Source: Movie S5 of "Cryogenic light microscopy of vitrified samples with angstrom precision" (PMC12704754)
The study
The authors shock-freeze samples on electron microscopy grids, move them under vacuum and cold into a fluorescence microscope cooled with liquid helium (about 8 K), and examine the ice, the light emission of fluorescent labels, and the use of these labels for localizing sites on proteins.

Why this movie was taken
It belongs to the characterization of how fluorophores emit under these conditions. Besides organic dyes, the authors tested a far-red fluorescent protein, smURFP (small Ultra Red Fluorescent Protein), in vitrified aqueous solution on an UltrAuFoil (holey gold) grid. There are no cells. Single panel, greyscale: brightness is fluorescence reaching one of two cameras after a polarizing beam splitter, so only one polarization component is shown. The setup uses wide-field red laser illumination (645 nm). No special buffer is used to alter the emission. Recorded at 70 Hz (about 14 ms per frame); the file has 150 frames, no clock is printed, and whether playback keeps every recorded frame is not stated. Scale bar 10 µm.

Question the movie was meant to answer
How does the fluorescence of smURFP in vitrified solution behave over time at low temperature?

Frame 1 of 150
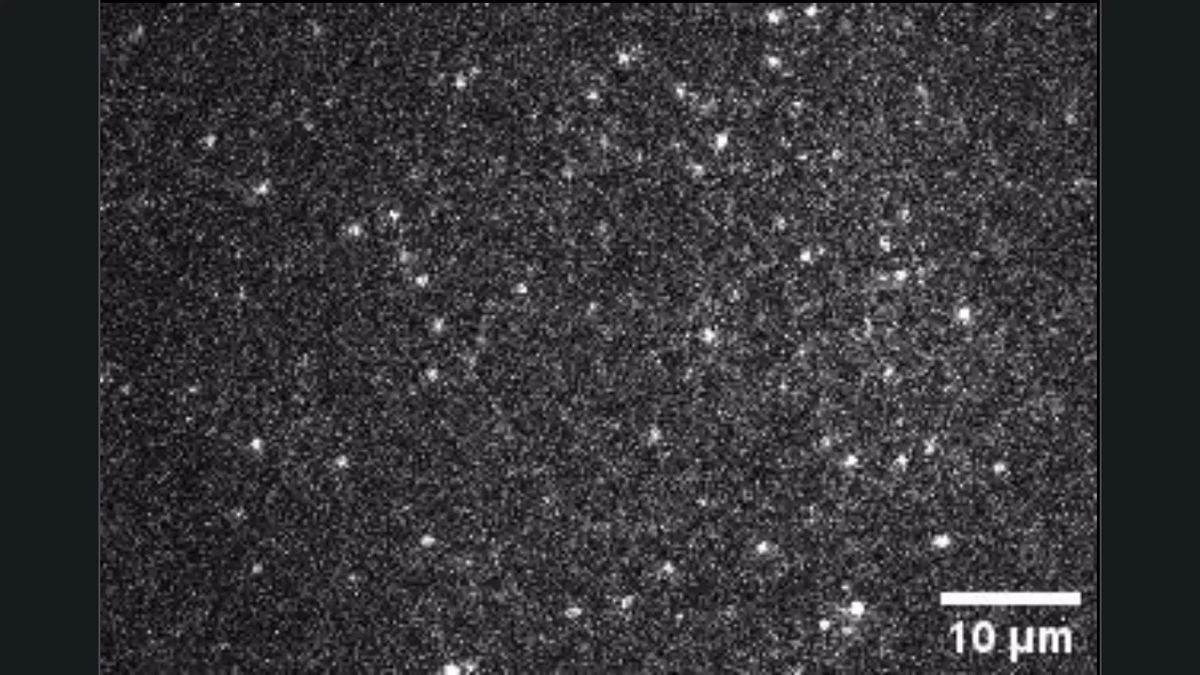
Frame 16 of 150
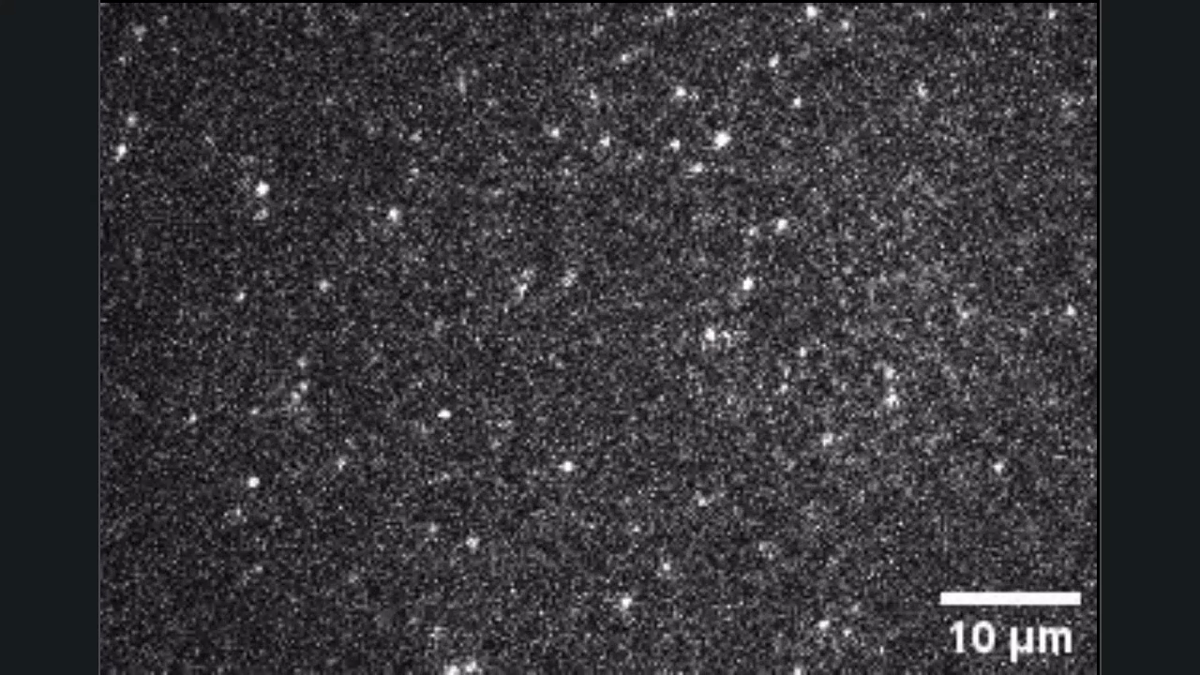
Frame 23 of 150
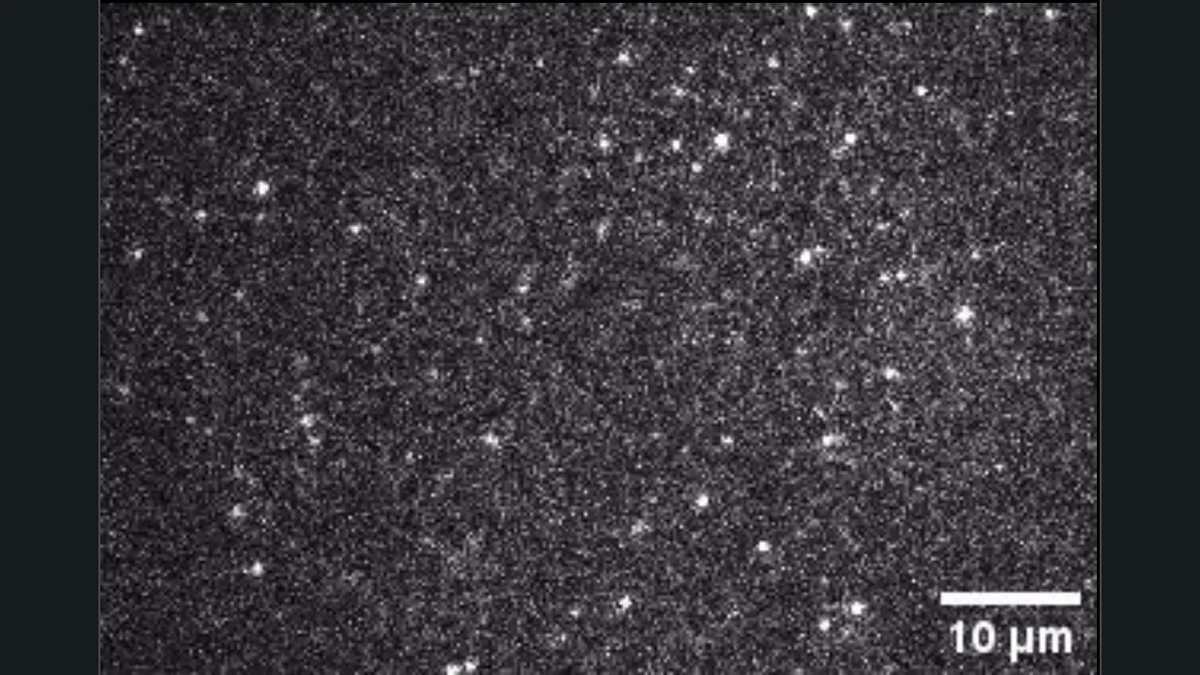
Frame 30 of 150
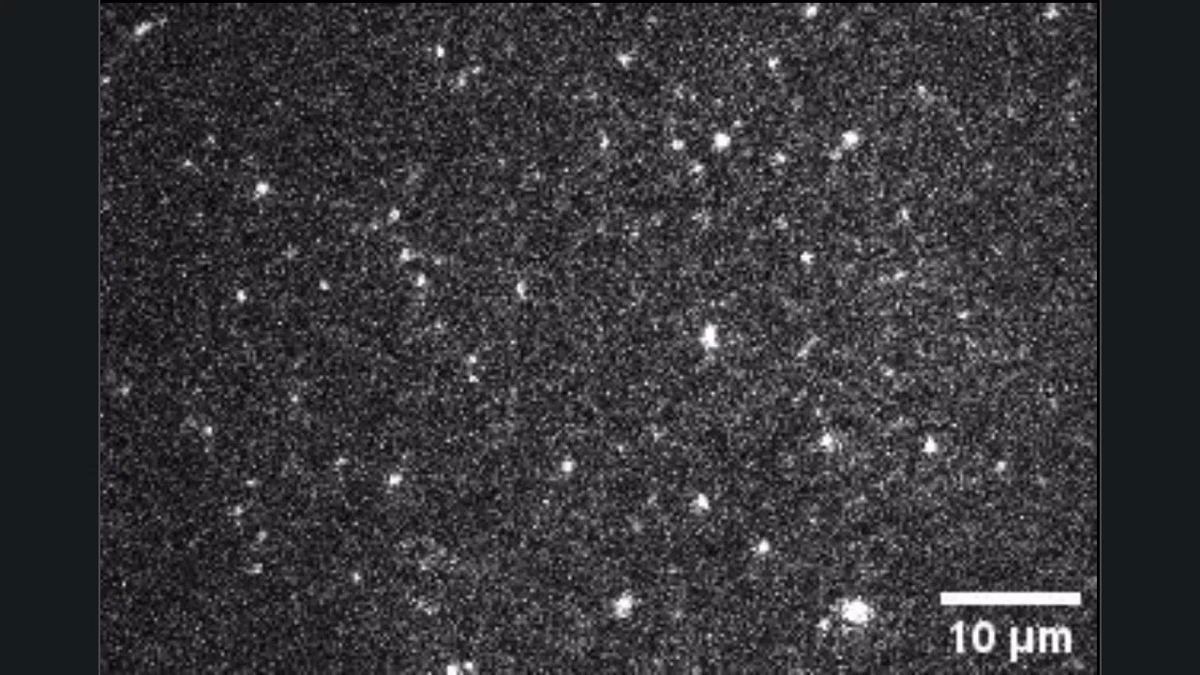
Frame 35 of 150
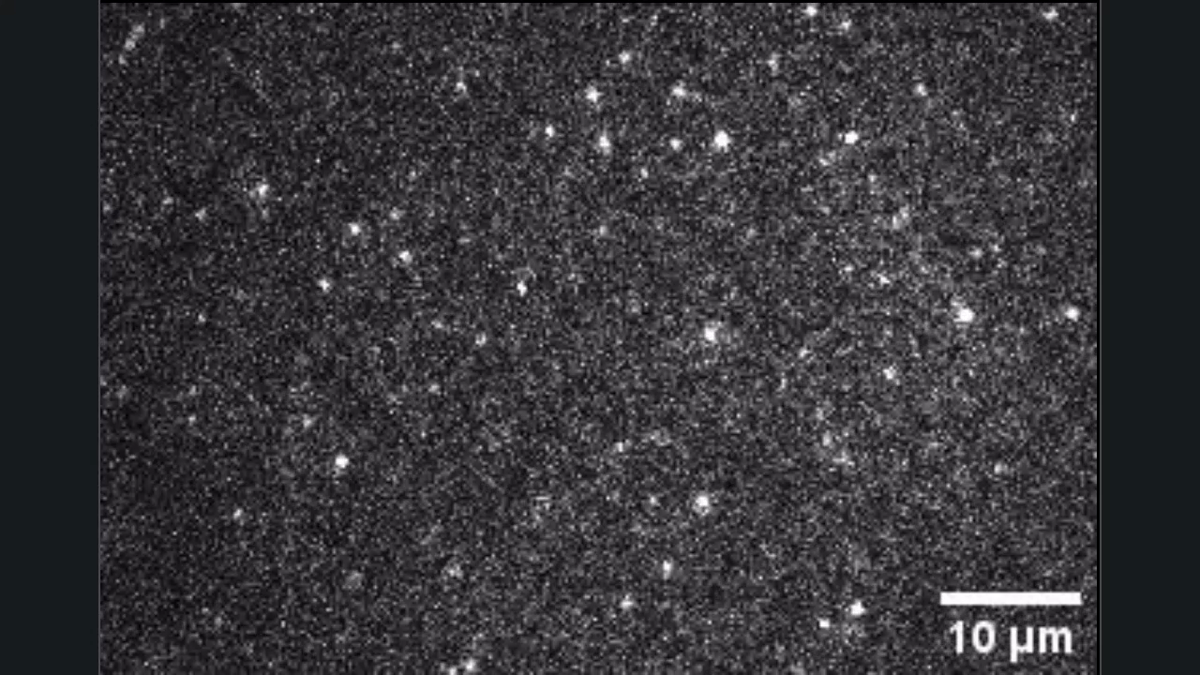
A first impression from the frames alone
Detected smURFP emitters avoid hole centres, so most of the measured light may come from protein over or beside gold. From the summary's time-averaged analysis: 2 of 114 sites lie within 0.9 µm of a hole centre against about 13 expected by area. Established: a nearby metal can quench, enhance or shorten emission depending on distance and dipole orientation, and can exchange charge with chromophores. Inference: the measured blinking may partly be that of protein near gold rather than protein suspended in ice. Thin or missing ice in the holes, protein adsorbed on the foil, or weaker light in the holes could each cause the pattern.

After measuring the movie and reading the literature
Glowing protein spots mostly miss the foil's holes
In this frozen sample nearly all detected flashes of the far-red protein come from above the gold foil rather than from its 2 µm holes, and the few flashes inside holes are fainter, so part of the gap may be dim molecules that were missed rather than absent protein.

The cause cannot be settled from this file: there is no electron image, ice map, lifetime or second polarization. The pattern itself is real.

Averaging all frames shows the foil's 2 µm holes as dark discs with bright rims; a lattice fitted to 155 of them places each spot. Three of the 114 brightest sites lie within 0.9 µm of a hole centre, where about 16 are expected. Flashes appear in 32 of 155 hole discs against 187 of 316 equal discs of foil. Flash density steps up at the hole edge and is flat beyond. Artificial spots are found equally well in both places, and in-hole flashes recur above chance.

In-hole flashes are also fainter. After dropping one hole that supplies a third of them, 5 of 50 pass a brightness cut, against 35% over foil. A noise-matched model with 0.5-0.6 times the brightness brackets most counts, while fewer but equally bright molecules predict too many bright ones; a mixture remains possible. So "emitters avoid holes" is too strong: detected emitters do.

Other movies agree only in part. Depletion appears in 3 of 4 gold-foil movies, counting this one. DNA rulers (S6) show none, and free dye (S4) loses only about half its distinct sites. On holey carbon (S3) sites are slightly fewer in holes and not fainter, but its holes are also larger. I infer that reflection from gold brightens molecules above it, together with thin ice in holes; focus, height or polarization could also dim in-hole spots.

That gold alters the blinking is not supported. On-times and on-fractions show no steady trend, though autocorrelation is low at the rim and only 15 in-hole sites were available. Nor was the protein simply suspended in ice: Methods give a foil with 2 nm carbon. That most light comes from over foil is true (94%), but area alone gives about 79%.

The source prints the pattern without comment: Supplementary Fig. S9F shows black holes with spots between them, while Fig. 2B at higher dye shows bright holes. Fig. S7 shows holes of one foil differing in electron brightness. The nearest known work, PMC6096488, describes particles excluded from thin hole centres or held by the support; gold reflectance is known. What is left is the single-molecule count and the brightness dependence, in few searches. It is a new case of a known kind, useful as a caution for correlative work.

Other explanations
1. Fewer molecules in holes (thin ice or emptied centres), no optical effect, about 25%. For: known in cryo-EM. Against: overpredicts bright in-hole events. A mix of fewer and modestly dimmer remains open.
2. In-hole molecules dim for another reason (different height or focus, weaker light, orientation seen through one polarizer), about 15%. Not separable from reflection with this file.
3. Protein stuck to the foil, about 10%. For: known for some samples. Against: Methods give a UF-2C grid with 2 nm carbon film, so a surface is available in holes; free dye shows depletion too (S4).
4. Gold alters blinking by quenching or charge exchange, under 5% on this evidence. Against: no monotonic trend of on-run, on-fraction or event brightness with distance over foil. For: rim autocorrelation is low (0.050). Only 15 in-hole sites and 14 ms frames; height above gold is unknown, so modest effects are not excluded.
5. Detection or display artefact, under 3%: equal injection recovery and inverted control.

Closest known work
Nearest: PMC6096488 (passages opened): thin ice in hole centres excludes particles, and samples with affinity for the support leave holes empty. Same spatial pattern; electron microscopy, no fluorescence or brightness. 
PMC5999397 (passages opened): ice often thinner at hole centres, fewer particle layers; no optics. 
PMC13038024 (passages opened): gold film reflectance simulated at about 44% (488 nm), gold masks sample outside holes; no molecule map. 
PMC9184724 (passages opened): ice screening on gold foil by electrons. 
PMC4258645 (abstract only): reflector beside a specimen gives standing-wave excitation. 
PMC9629489 (abstract only): macromolecules bind grid supports. 
PMC12704754 (source, passages opened). 
Left as new: counts of blinking single molecules over gold against holes at 8 K, and that the in-hole ones are dimmer, so the gap depends on the brightness threshold.

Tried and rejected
Detection bias (equal injections, inverted control). One hot hole causing the dimness (rejected: 10% vs 35% without it). My first brightness fit ignored noise and is replaced by the noise-matched one. The per-disc maximum comparison (6.74 vs 8.12, p = 9e-5) is not relied on, since foil discs hold more events. Crowding at the rim: blink events are flat over foil; only mean-image sites rise there (1.5-2.1x). Ice gradient by columns: not orderly. Universal gold effect: S6 shows none. Splices, bleaching: steady frame differences 18.7-19.2 and mean 54.5-56.3. Poorly fitted parts of S6 and S7 excluded.

